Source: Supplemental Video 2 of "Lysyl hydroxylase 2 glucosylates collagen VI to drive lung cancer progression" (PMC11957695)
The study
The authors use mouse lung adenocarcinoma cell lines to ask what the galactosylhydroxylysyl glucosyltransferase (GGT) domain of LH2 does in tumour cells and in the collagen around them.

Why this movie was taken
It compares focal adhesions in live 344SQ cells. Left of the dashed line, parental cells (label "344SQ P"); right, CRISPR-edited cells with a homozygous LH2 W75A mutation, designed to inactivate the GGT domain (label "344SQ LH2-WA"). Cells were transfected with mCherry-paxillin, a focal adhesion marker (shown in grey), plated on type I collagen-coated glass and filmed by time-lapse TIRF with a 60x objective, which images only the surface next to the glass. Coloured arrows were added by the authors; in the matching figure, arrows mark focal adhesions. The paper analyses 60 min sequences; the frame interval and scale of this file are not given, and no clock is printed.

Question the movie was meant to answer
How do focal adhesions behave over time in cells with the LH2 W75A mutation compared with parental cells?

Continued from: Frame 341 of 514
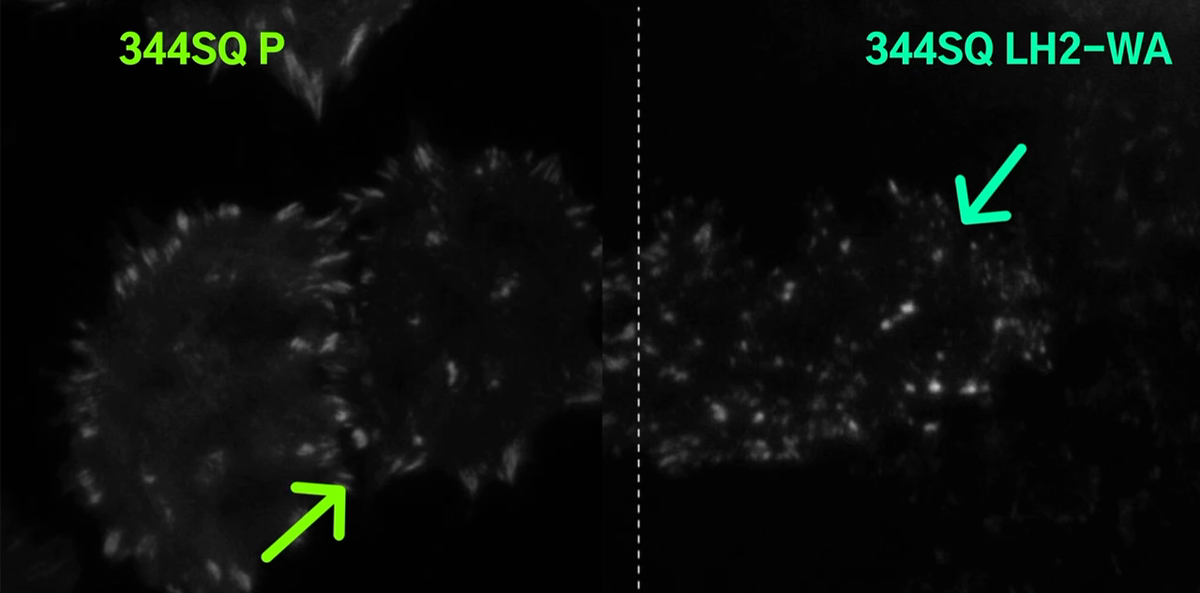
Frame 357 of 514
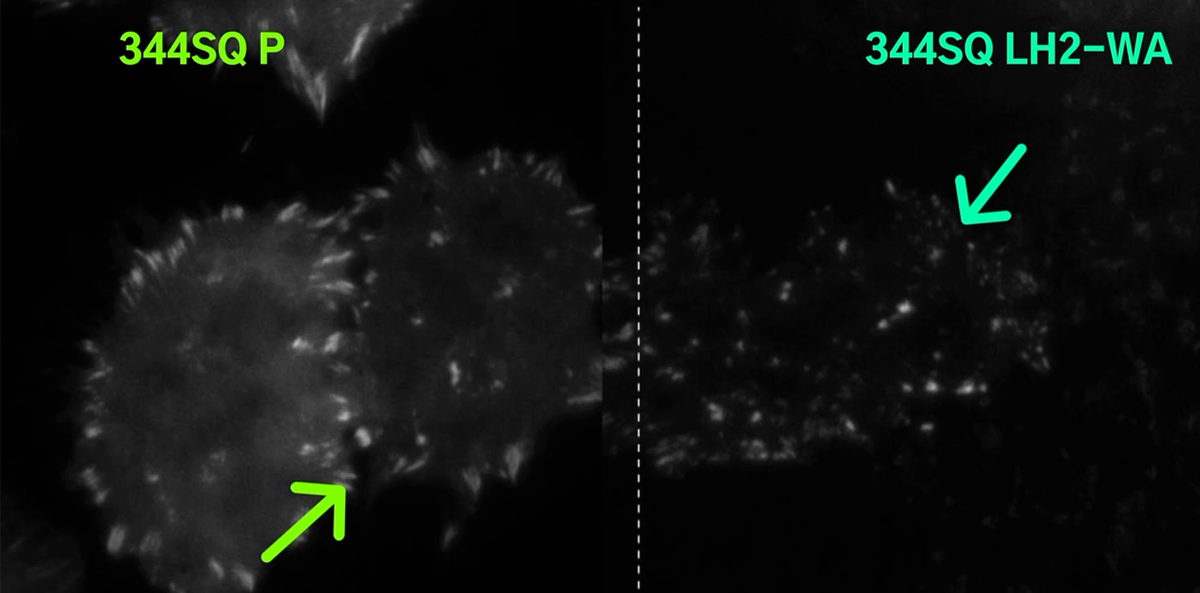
The parental cells keep their main grip on collagen while the right-hand cell probes beyond it. A faint paxillin streak appears outside that cell's lower edge about two-thirds of the way through and persists, and the spike on its upper rim reaches slightly farther. Both are probably filopodia with small adhesions, although the lower one could be a retraction fibre left where the cell earlier withdrew its process. In the left-hand cell, the upper-left margin draws in slightly and its adhesions resolve into slimmer, parallel radial streaks, as expected if contractile actin is pulling on them. The streaks along the contact and the rounded adhesion near the arrow stay put. That cell's sudden final glow is diffuse, so it does not show new adhesion assembly.

In the mutant cells, the paired and central adhesions remain anchored. Fine spots along the upper edge and right flank weaken from mid-interval, but the larger adhesions dim with them, so disassembly cannot be separated from focus or illumination.

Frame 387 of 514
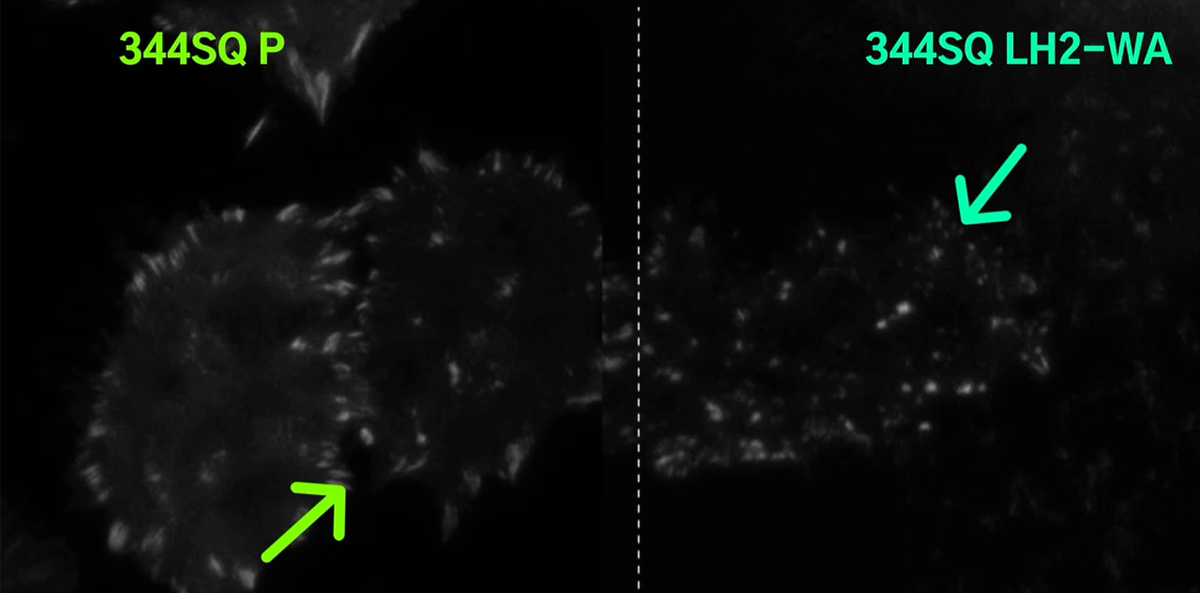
The upper parental cell builds a new grip on collagen ahead of its pointed tip. A barely visible paxillin streak beside that tip brightens and lengthens steadily into a distinct elongated adhesion, even as the neighbouring cells dim, so this is real recruitment. It probably sits in a thin protrusion too faint to see, with integrins clustering and actomyosin pull drawing the complex out. The right-hand cell's upper spike withdraws while the adhesion at its base stays, which fits a probing filopodium, and its streak below the lower edge thickens into a patch. Along the contact, fine streaks appear just beyond the established row, suggesting the left-hand cell is edging forward there. The rounded adhesion near the arrow becomes slightly more compact but keeps its brightness, so it is not visibly losing paxillin.

In the mutant cells, the central and paired adhesions again persist, and a fourth spot strengthens at the outer end of the pair, making a short row. The streak at the upper edge fades strongly compared with these sites, while paxillin gathers at the lower right flank. Mutant edge adhesions are therefore released too, around the long-lived ones.

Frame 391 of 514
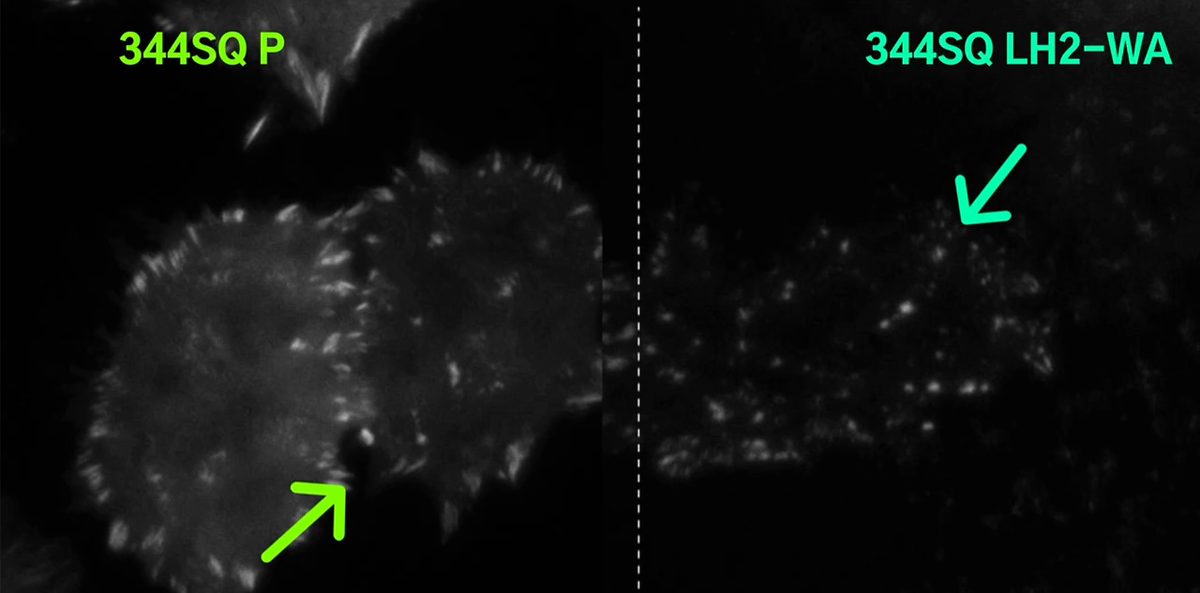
Neither line visibly remodels its grip on collagen here, where only one new exposure arrives, so the interval is too short to rank turnover. All three parental cells brighten together, but the gain is in their diffuse haze; the adhesions keep the same contrast above it, which points to deeper excitation or a focus change rather than paxillin recruitment. The new adhesion beside the upper cell's tip keeps its place and elongated shape, as do the streaks along the contact and the compact rounded adhesion near the arrow. The brighter cell bodies also show a cell-free gap between the rounded adhesion and the left-hand cell's lobe, so it probably anchors the right-hand cell's margin.

In the mutant cells, the paired and central adhesions and the lower-edge row stay anchored. Weaker spots dim slightly along with the rest of the panel, so this is not evidence of disassembly.

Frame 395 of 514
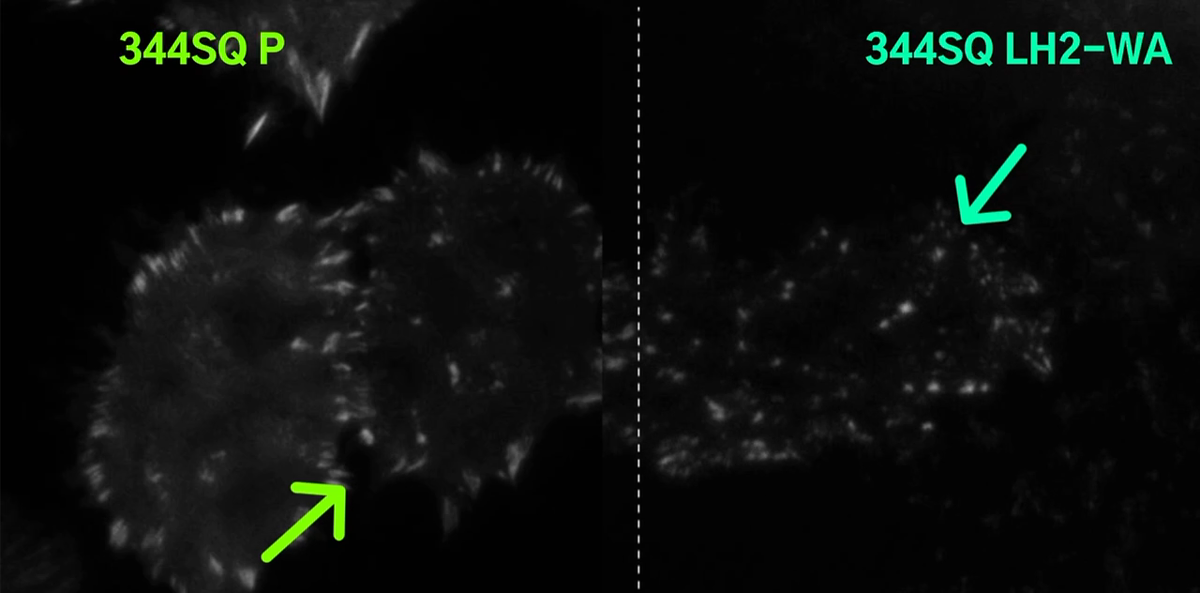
Both lines keep their grip on collagen, with no adhesion clearly gained or lost in the one new exposure that arrives, so the interval again cannot rank their turnover. All three parental cells dim together, reversing the rise just before. The haze across their cell bodies falls by a quarter to almost a half while the adhesions keep their contrast, which fits less light reaching the unbound paxillin pool just above the glass, while paxillin held in integrin complexes at the surface stays visible. A cell-wide release from adhesions would instead be expected to weaken the streaks and feed the haze. The contact streaks, the new adhesion beside the upper cell's tip and the rounded one near the arrow keep their positions and shapes.

In the mutant cells, the paired and central adhesions and the lower-edge row stay anchored. Fine spots on the right flank look slightly more distinct, but focus could explain this small change.

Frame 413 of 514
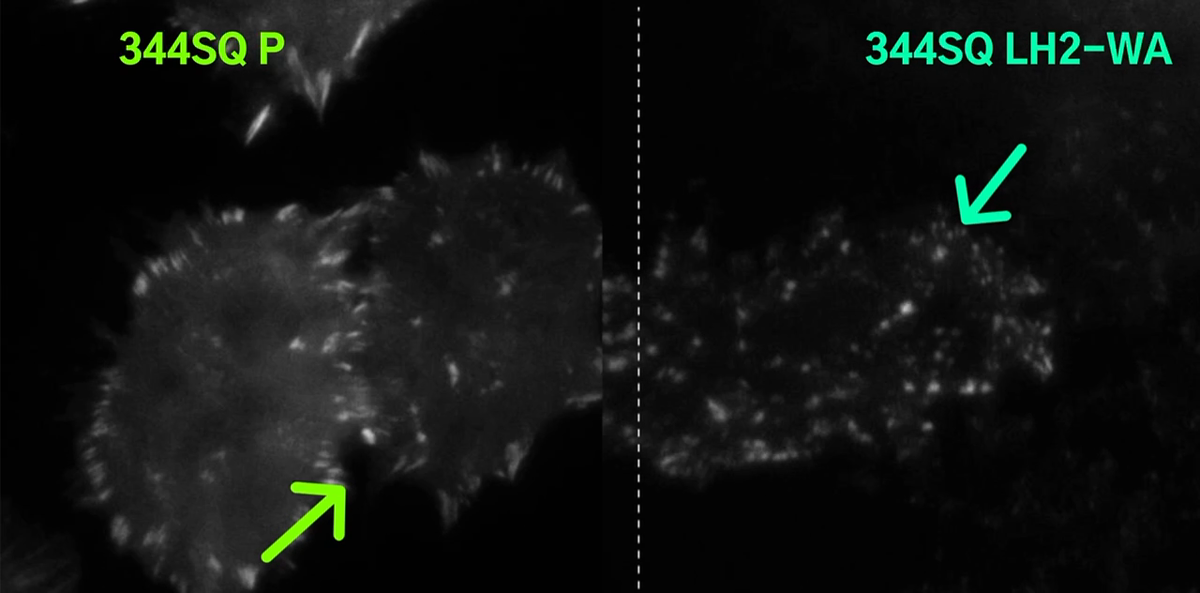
The parental cells keep their established grip on collagen, and the left-hand cell may be adding fine new attachments along the contact. Just above the arrow, a set of thin, parallel paxillin streaks beyond its main row becomes slightly more distinct and is still visible when the cell dims. This fits small adhesions forming under a slowly advancing edge, though the neighbour could own some of them. The older contact streaks persist, and the rounded adhesion across the gap brightens against its surroundings, so it is gaining rather than losing paxillin. The left-hand cell's diffuse signal rises, falls and rises again while these sites stay put, which again points to illumination or focus.

In the mutant cells, the paired and central adhesions and the lower-edge row stay anchored. Large clusters and fine spots brighten together at the end, so this does not show new assembly, and the interval does not separate the two lines' turnover.

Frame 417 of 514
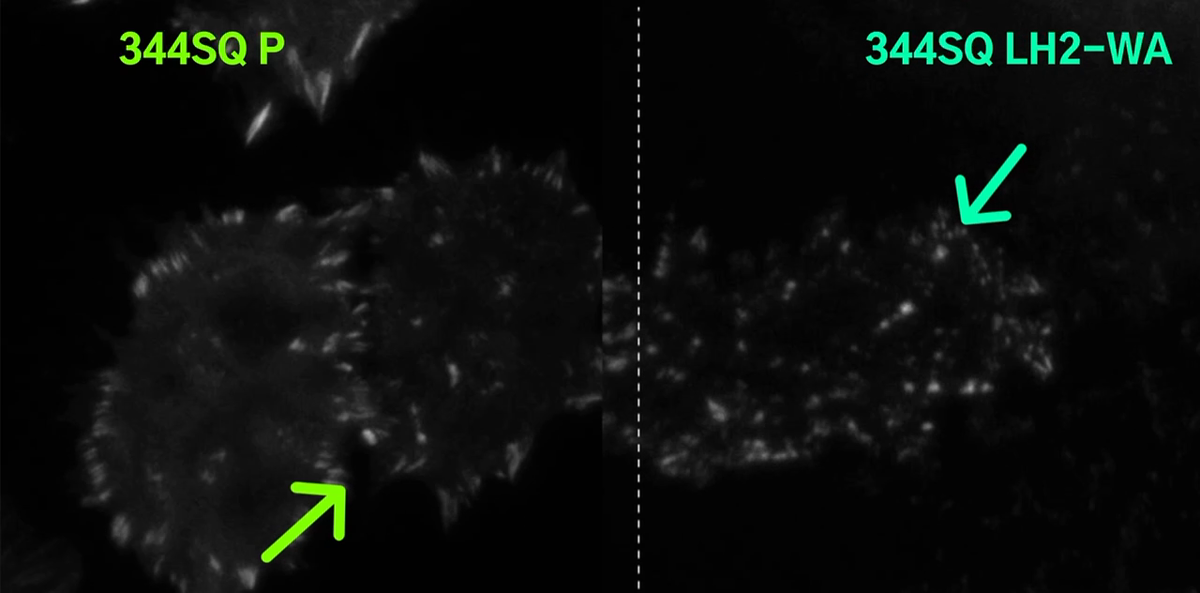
The right-hand parental cell starts a new protrusion from its upper corner, over the top edge of its neighbour: a patch of fine paxillin signal becomes visible beyond the compact adhesion there, probably nascent adhesions under a thin lamella. It shows up although the parental haze drops abruptly, so it is not just brighter illumination. Elsewhere, in the one new exposure of this interval, the contact streaks, the rounded adhesion near the arrow and the one beside the upper cell's tip keep their places and shapes, so the drop in haze is not release of paxillin from adhesions. The fine parallel streaks just above the arrow remain visible without the haze, which supports their being small adhesions.

With less haze, the left-hand parental cell's grip is clearly concentrated at its margin, with only sparse spots beneath its centre, whereas the right-hand parental cell has several under its body. In the mutant cells, the paired and central adhesions and the lower-edge row stay anchored, with many spots spread beneath the cell body. That is a difference in where adhesions sit, variable even between parental cells, and not in how long they last.

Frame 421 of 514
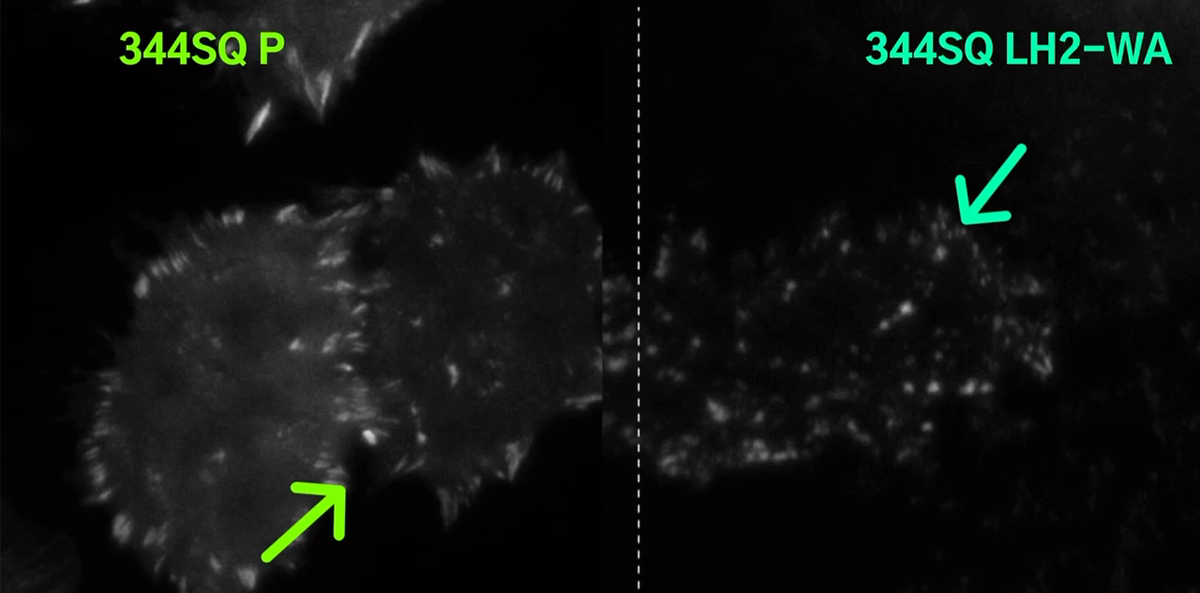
The right-hand parental cell continues its new protrusion over the neighbour's top edge, where the patch of fine paxillin spots grows more distinct beyond its upper corner, as expected if nascent adhesions form under an advancing lamella. Part of that gain is brighter haze, since only one new exposure arrives and diffuse paxillin signal jumps in all the parental cells. The contact streaks, the marginal radial adhesions and the rounded adhesion across the gap keep their places, shapes and contrast. The jump also lightens a dark zone beneath the left-hand cell's centre. This probably means the excitation light reaches farther into the unbound paxillin pool, since recruitment would brighten discrete sites instead. The fine streaks beyond the contact row stand out more as the whole area brightens, so this is not new assembly, and which cell owns them is still unclear.

In the mutant cells, the paired and central adhesions, the right-flank spots and the lower-edge row stay anchored, and their slight changes in brightness are not evidence of turnover.

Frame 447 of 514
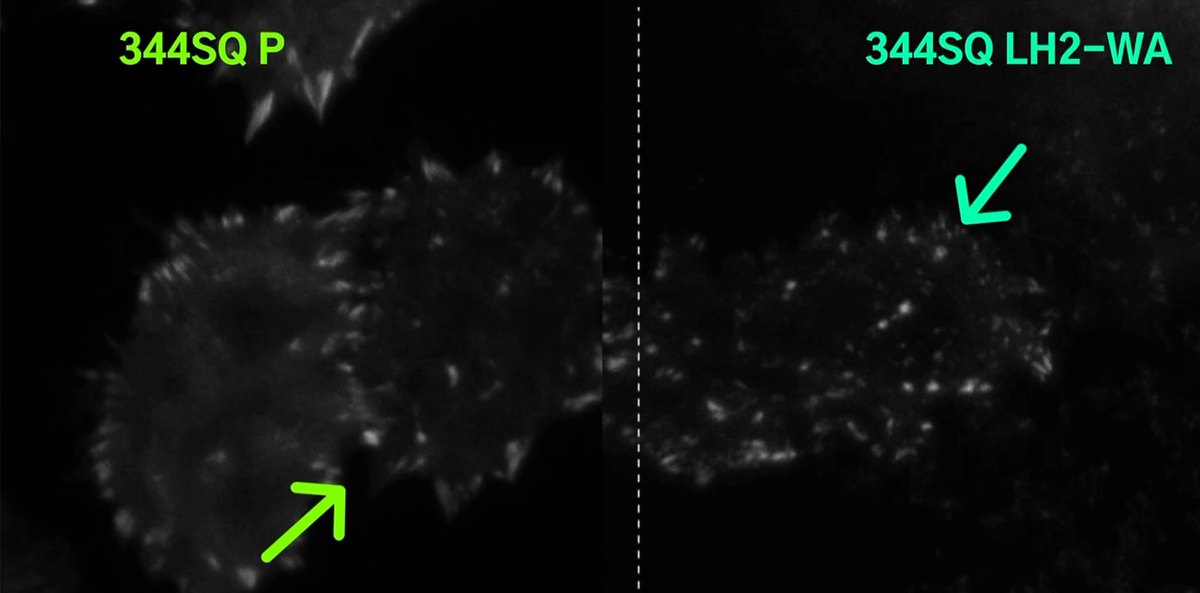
The left-hand parental cell begins to push out its upper-left corner. Faint new paxillin streaks multiply just beyond the old radial row there and persist as the haze falls, as expected when nascent adhesions form under an advancing edge. The right-hand cell's protrusion over the neighbour's top edge resolves: its patch of fine spots narrows to a short, compact adhesion, probably one that matured while the rest were dismantled. The fine parallel streaks above the arrow fade into a fan, but the older contact streaks lose about the same share of their brightness as the panel dims, so selective loss is not shown. The upper cell's recently built adhesion broadens and extends back toward the cell body, probably as actomyosin pull draws more integrin and paxillin into it.

In the mutant cells, the paired and central adhesions and the lower-edge row stay anchored. The right-flank cluster thins further on its inner side and keeps paxillin mainly at its outer tip, so the grip has moved outward with the edge. The fine spots that sharpen across the panel at the end probably reflect focus, not new assembly.

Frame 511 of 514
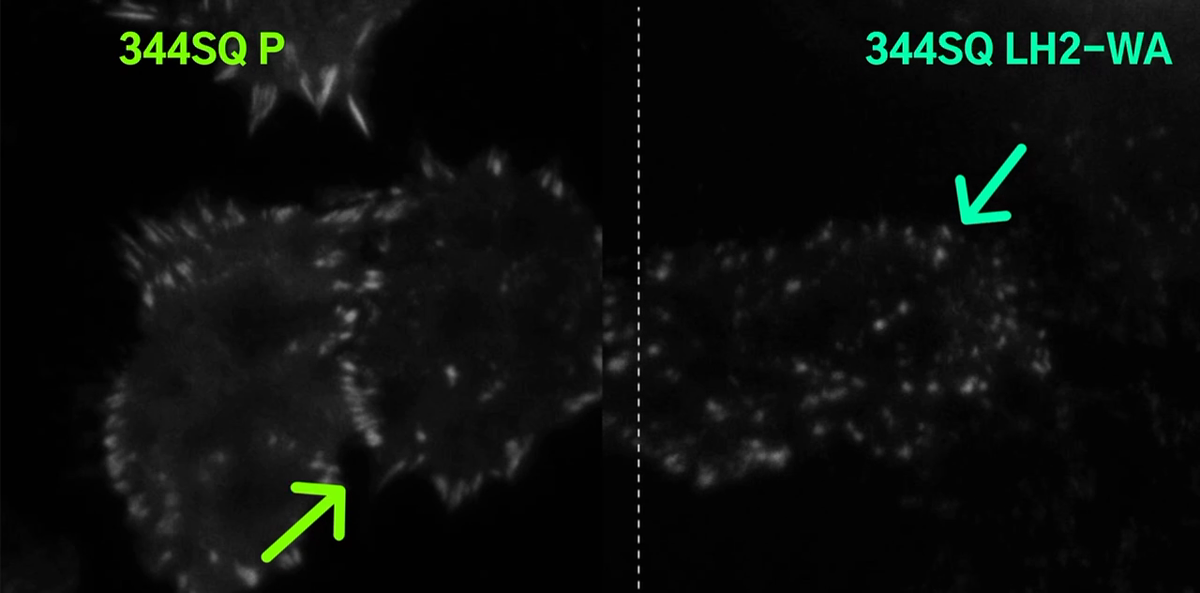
The left-hand parental cell keeps advancing at its upper-left corner. The faint paxillin streaks beyond the old radial row lengthen and spread steadily into a parallel fan, as expected when nascent adhesions under a protrusion mature along pulling actin bundles; the older row remains behind. Above the arrow, the fine streaks sharpen into a ladder of short adhesions. The rounded adhesion at the ladder's lower end loses roughly a quarter of its brightness without shrinking and comes to look like the last rung, so it is probably losing some paxillin while still attached. The upper cell builds a new long adhesion on one side of its tip while the one built earlier on the other side weakens, showing assembly and loss within one cell.

In the mutant cells, the paired adhesions, now part of a row of four, the arrowed spot and much of the lower-edge row persist, while the right-flank cluster breaks into weaker spots. The panel also softens, so some of that loss may be focus. Long-lived mutant sites fit slower turnover, but parental rows persist too, so lifetimes need measuring.

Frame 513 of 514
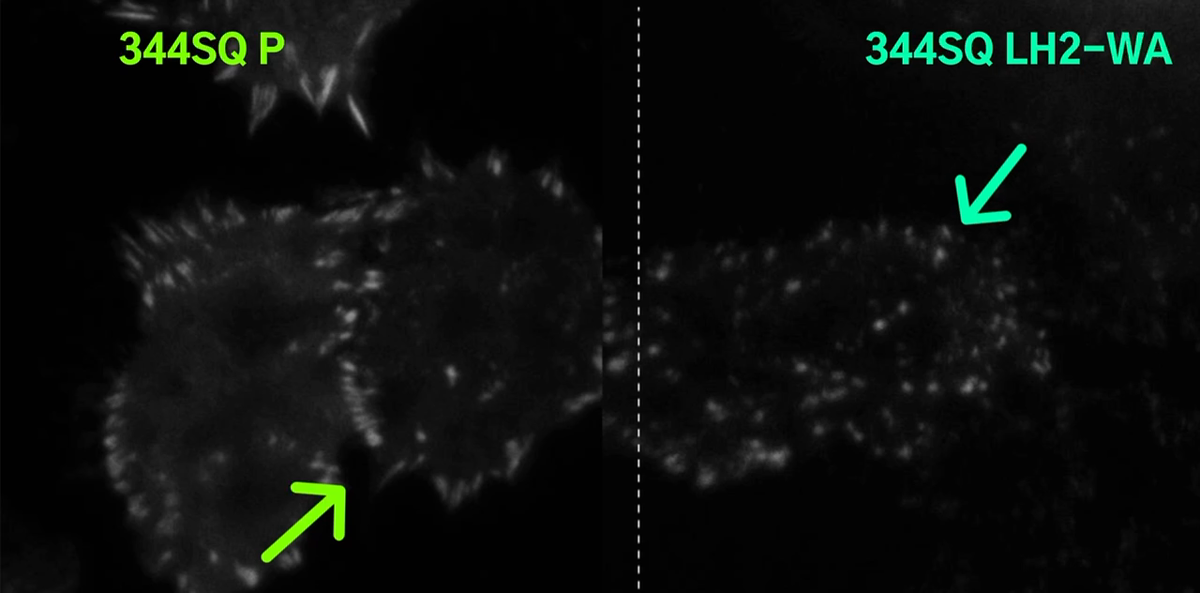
These last frames hold no new exposure, so their sameness says nothing about how long the integrin-collagen attachments last. They do give the final layout: the parental fan of radial streaks, the ladder above the arrow and the upper cell's tip adhesions, and the mutant's row of paired adhesions, lower-edge row, arrowed spot and scattered right-flank spots.

Parental paxillin lies mostly in marginal adhesions, more of them elongated, as expected where actin bundles pull on the edge, while mutant paxillin sits in short spots, many beneath the cell body. Over the whole movie, parental cells repeatedly built and released adhesions as their margins advanced and withdrew. The mutant cell also advanced its edges, assembling and losing small adhesions there, but it kept several large sites, including the compact part of the arrowed cluster. That fits slower turnover at some mutant sites, possibly through altered matrix or integrin signalling, but with so few cells and unstable brightness it remains a suggestion.

